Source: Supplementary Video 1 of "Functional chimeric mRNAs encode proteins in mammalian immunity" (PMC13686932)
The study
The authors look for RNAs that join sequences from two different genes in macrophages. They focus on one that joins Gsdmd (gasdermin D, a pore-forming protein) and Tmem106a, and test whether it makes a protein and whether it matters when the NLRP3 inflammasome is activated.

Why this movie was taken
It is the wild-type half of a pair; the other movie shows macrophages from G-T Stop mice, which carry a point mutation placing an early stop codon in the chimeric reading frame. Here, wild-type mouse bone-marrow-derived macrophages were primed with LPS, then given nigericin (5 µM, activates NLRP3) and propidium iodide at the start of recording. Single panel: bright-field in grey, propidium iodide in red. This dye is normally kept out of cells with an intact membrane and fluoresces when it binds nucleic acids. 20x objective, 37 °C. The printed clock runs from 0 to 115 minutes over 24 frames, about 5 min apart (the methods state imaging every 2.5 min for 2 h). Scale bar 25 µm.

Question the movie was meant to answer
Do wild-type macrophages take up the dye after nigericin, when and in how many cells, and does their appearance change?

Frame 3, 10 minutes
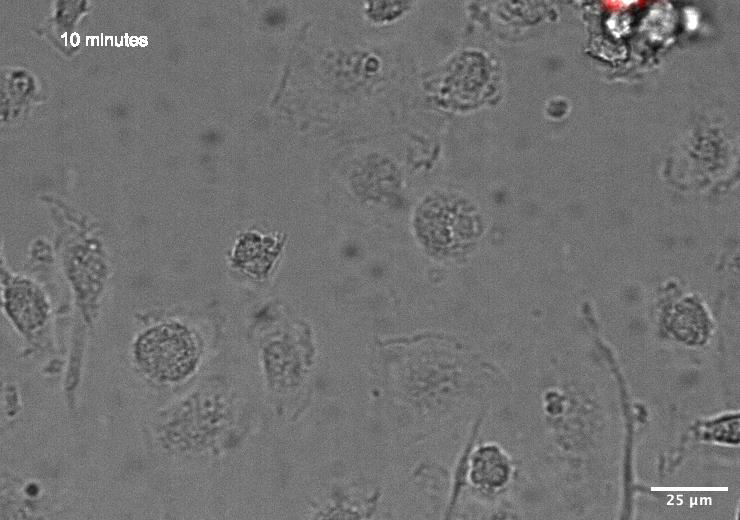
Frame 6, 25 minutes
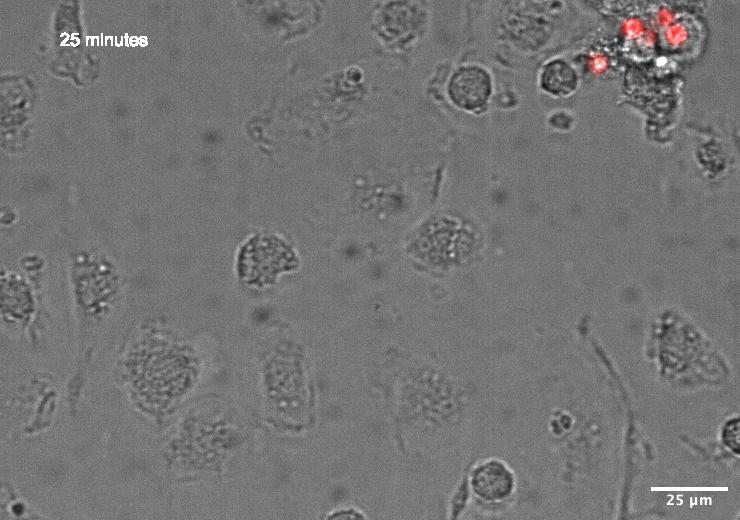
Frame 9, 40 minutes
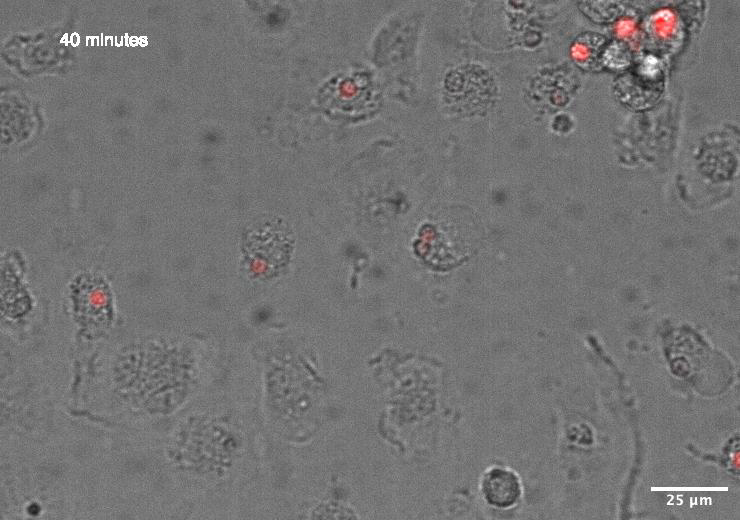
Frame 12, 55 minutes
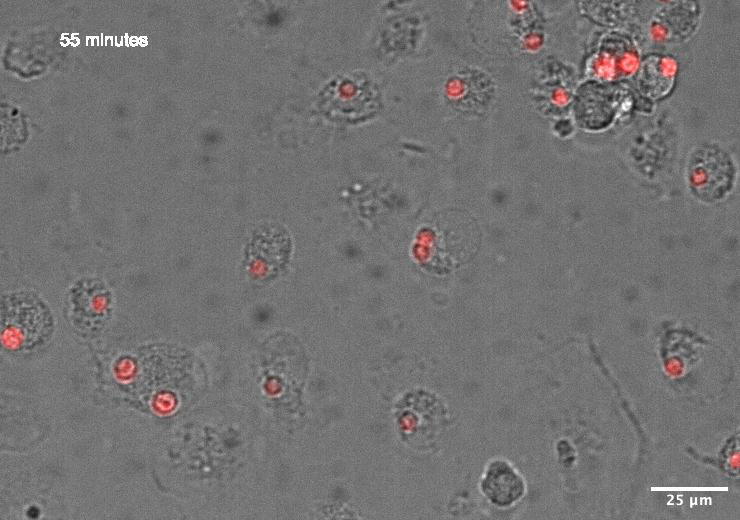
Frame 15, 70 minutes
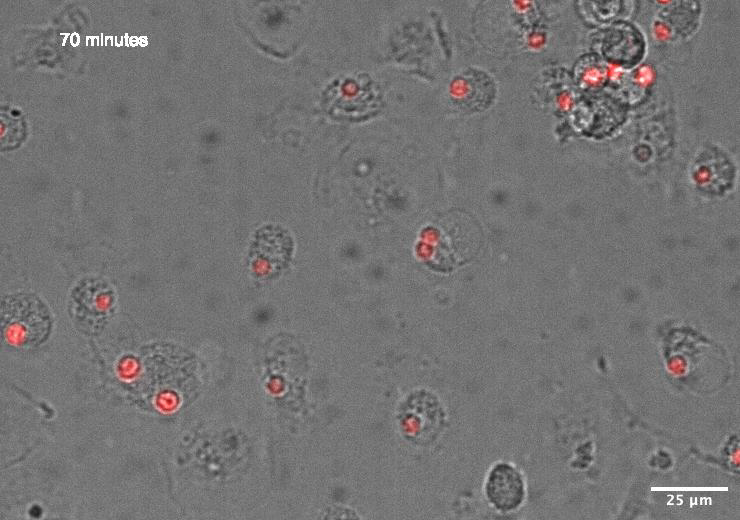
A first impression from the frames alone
Macrophages lose their dense, refractile look and reveal a sharp nucleus before the dye stains it. The rounded cell left of the clump has a dark rim and bright halo at 35 min. By 40 min it is flat and granular with an unstained round body at one side, and that body is stained at 45 min. The two-nucleus cell shows two sharp, unstained bodies at 45 min and both are strong at 55 min. Bright-field contrast falls when cytoplasm is diluted or lost, so water entry or small-solute exchange may come before detectable dye entry. That reading is inference. The zero-cut dye display and slow accumulation of a weak signal could give the same order.

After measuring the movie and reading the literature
Dying macrophages clear and show nuclei before staining
In about half of the dying macrophage nuclei checked (11 of 20 in two movies), a sharp round nucleus became visible about five minutes before a death dye clearly showed in it, though weak hidden dye could not be ruled out.

The tests that would decide the interpretation cannot be run on this file: raw dye signal, cell volume, dry mass and ion flux are all missing. What can be tested is the displayed order.

That order is real. In 11 of 20 checked nuclei (6 of 12 here, 5 of 8 in G-T Stop) a sharp round nucleus is visible in the frame before clear dye; in 10 of the 11 displayed red is exactly zero. The rounded cell left of the clump loses half its rim contrast between 35 and 40 min, 37.7 to 17.6, but its nucleus then already carries a trace of red (0.8). The two-nucleus cell has two unstained rings at 45 min, weak dye at 50 and strong dye at 55 min. The second rounded cell does not separate the events. In two other cells here, dye is already strong in the first changed frame.

The support is uneven. A template test passes in 5 of the 6 nuclei here but in only 2 of 5 in G-T Stop. A ring test passes in 5 of 6 here and 5 of 5 in G-T Stop, where it also accepts one nucleus that I did not count and partly responds to a cell rim. The cell at the right edge passes only when centred by hand. Focus drift is unlikely because neighbours stay unchanged, but a living spindle cell also shows its nucleus, so visibility alone is no death mark.

Whether dye truly enters later is open. With constant permeability, uptake traces back to 0.2-2.1 min before the first red frame in 9 of 9 fitted nuclei, after exposure. If permeability grows linearly, 1 of 9 reaches the exposure frame; if quadratically, 5 of 9 do. Growing pores are plausible, so the display floor remains an equal rival.

Water entry and dilution is inferred. It fits published work: swelling and calcium entry precede dye in macrophages dying by other inflammasomes (PMC6294780), and PI enters after a smaller dye (PMC5682879). Nuclear collapse is a second, compatible source; fitted diameters shrink while dye enters in 10 of 11. PMC6294780 saw nuclear rounding together with dye but sampled every 10 min; PMC5682879 saw swelling only after dye.

The order is not specific to wild-type cells. The source paper reports PI uptake rate only, in the passages found; its figures could not be viewed. This is a real, mostly expected sequence, with a possible small refinement of the published order that only raw 2.5 min data could establish.

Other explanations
1. Display floor plus slow or accelerating dye accumulation: no true delay of PI entry. About 50%. For: red hard-clipped to 0; traces of 1-3 units one frame before strong red in cell A, x278 and x679; growing-permeability fits reach the exposure frame in 1 of 9 to 5 of 9 nuclei. Against: constant-permeability fits give later entry in 9 of 9.
2. Nuclear or cytoskeletal collapse rather than dilution as the source of the sharp nucleus. About 25% as the main cause, and may coexist. For: flat cells without a refractile rim also expose a nucleus; fitted diameters keep shrinking in 10 of 11; one G-T Stop cell has an outlined elongated nucleus in frames 20-23 that rounds at frame 24 without dye. Against: abrupt loss of rim contrast in 2 of 3 measured rounded cells. Not tested: any cytoskeletal or nuclear marker.
3. Focus change or a nucleus moving into focus: below 5% as the whole cause. Unaffected neighbours in the same frames. But a living spindle cell in G-T Stop shows its nucleus throughout, so visibility alone does not mark death.
4. Specific to wild-type: not supported; 5 of 8 nuclei in G-T Stop show the same.

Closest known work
NEAREST: PMC6294780 (opened; de Vasconcelos, BMDMs, LeTx/FlaTox/LPS transfection). Same: swelling of 30-50%, from about 13 min before Sytox with LeTx; calcium entry 6-15 min before PI; nuclear rounding and condensation. Differs: fluorescence, other triggers in the passages read, and nuclear rounding placed concurrent with Sytox entry at 10 min sampling. Left as new: a bright-field round nucleus about 5 min before displayed PI after nigericin, which is inside that paper's sampling error.
PMC5682879 (opened; DiPeso, BMMs, RodTox). Same: dyes enter by size, PI after Sytox Blue. Differs: swelling reported after Sytox Blue, and no pyroptotic parameter seen before dye.
PMC6994697 (opened; quantitative phase imaging of lytic death in prostate lines). Same: loss of cell mass and density linked to PI onset. Differs: not macrophages, no nucleus-before-dye order in the passages read.
PMC10611922 (not opened, abstract only): organelles retained in pyroptotic corpses.

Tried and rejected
Texture-based cell area was unusable (378 to 3485 um2 as neighbours merged), so no swelling number is claimed. Rim contrast did not drop clearly in the small G-T Stop cell. Whole-field registration before 60 min was unreliable because cells move; first nuclear tracking misplaced 167 and 571, and 167 was redone. Template test failed in x679 and in 3 of 5 counted G-T Stop nuclei; ring test failed for x679 in free search and was non-specific in the giant cell. My first kinetic argument mixed in nuclei that were not exposed before dye and assumed constant permeability; redone on nine exposed-first nuclei with growing permeability, it no longer establishes a lag. Searches for holotomography and nuclear papers gave nothing closer. A genotype difference in lag could not be tested with one field each.

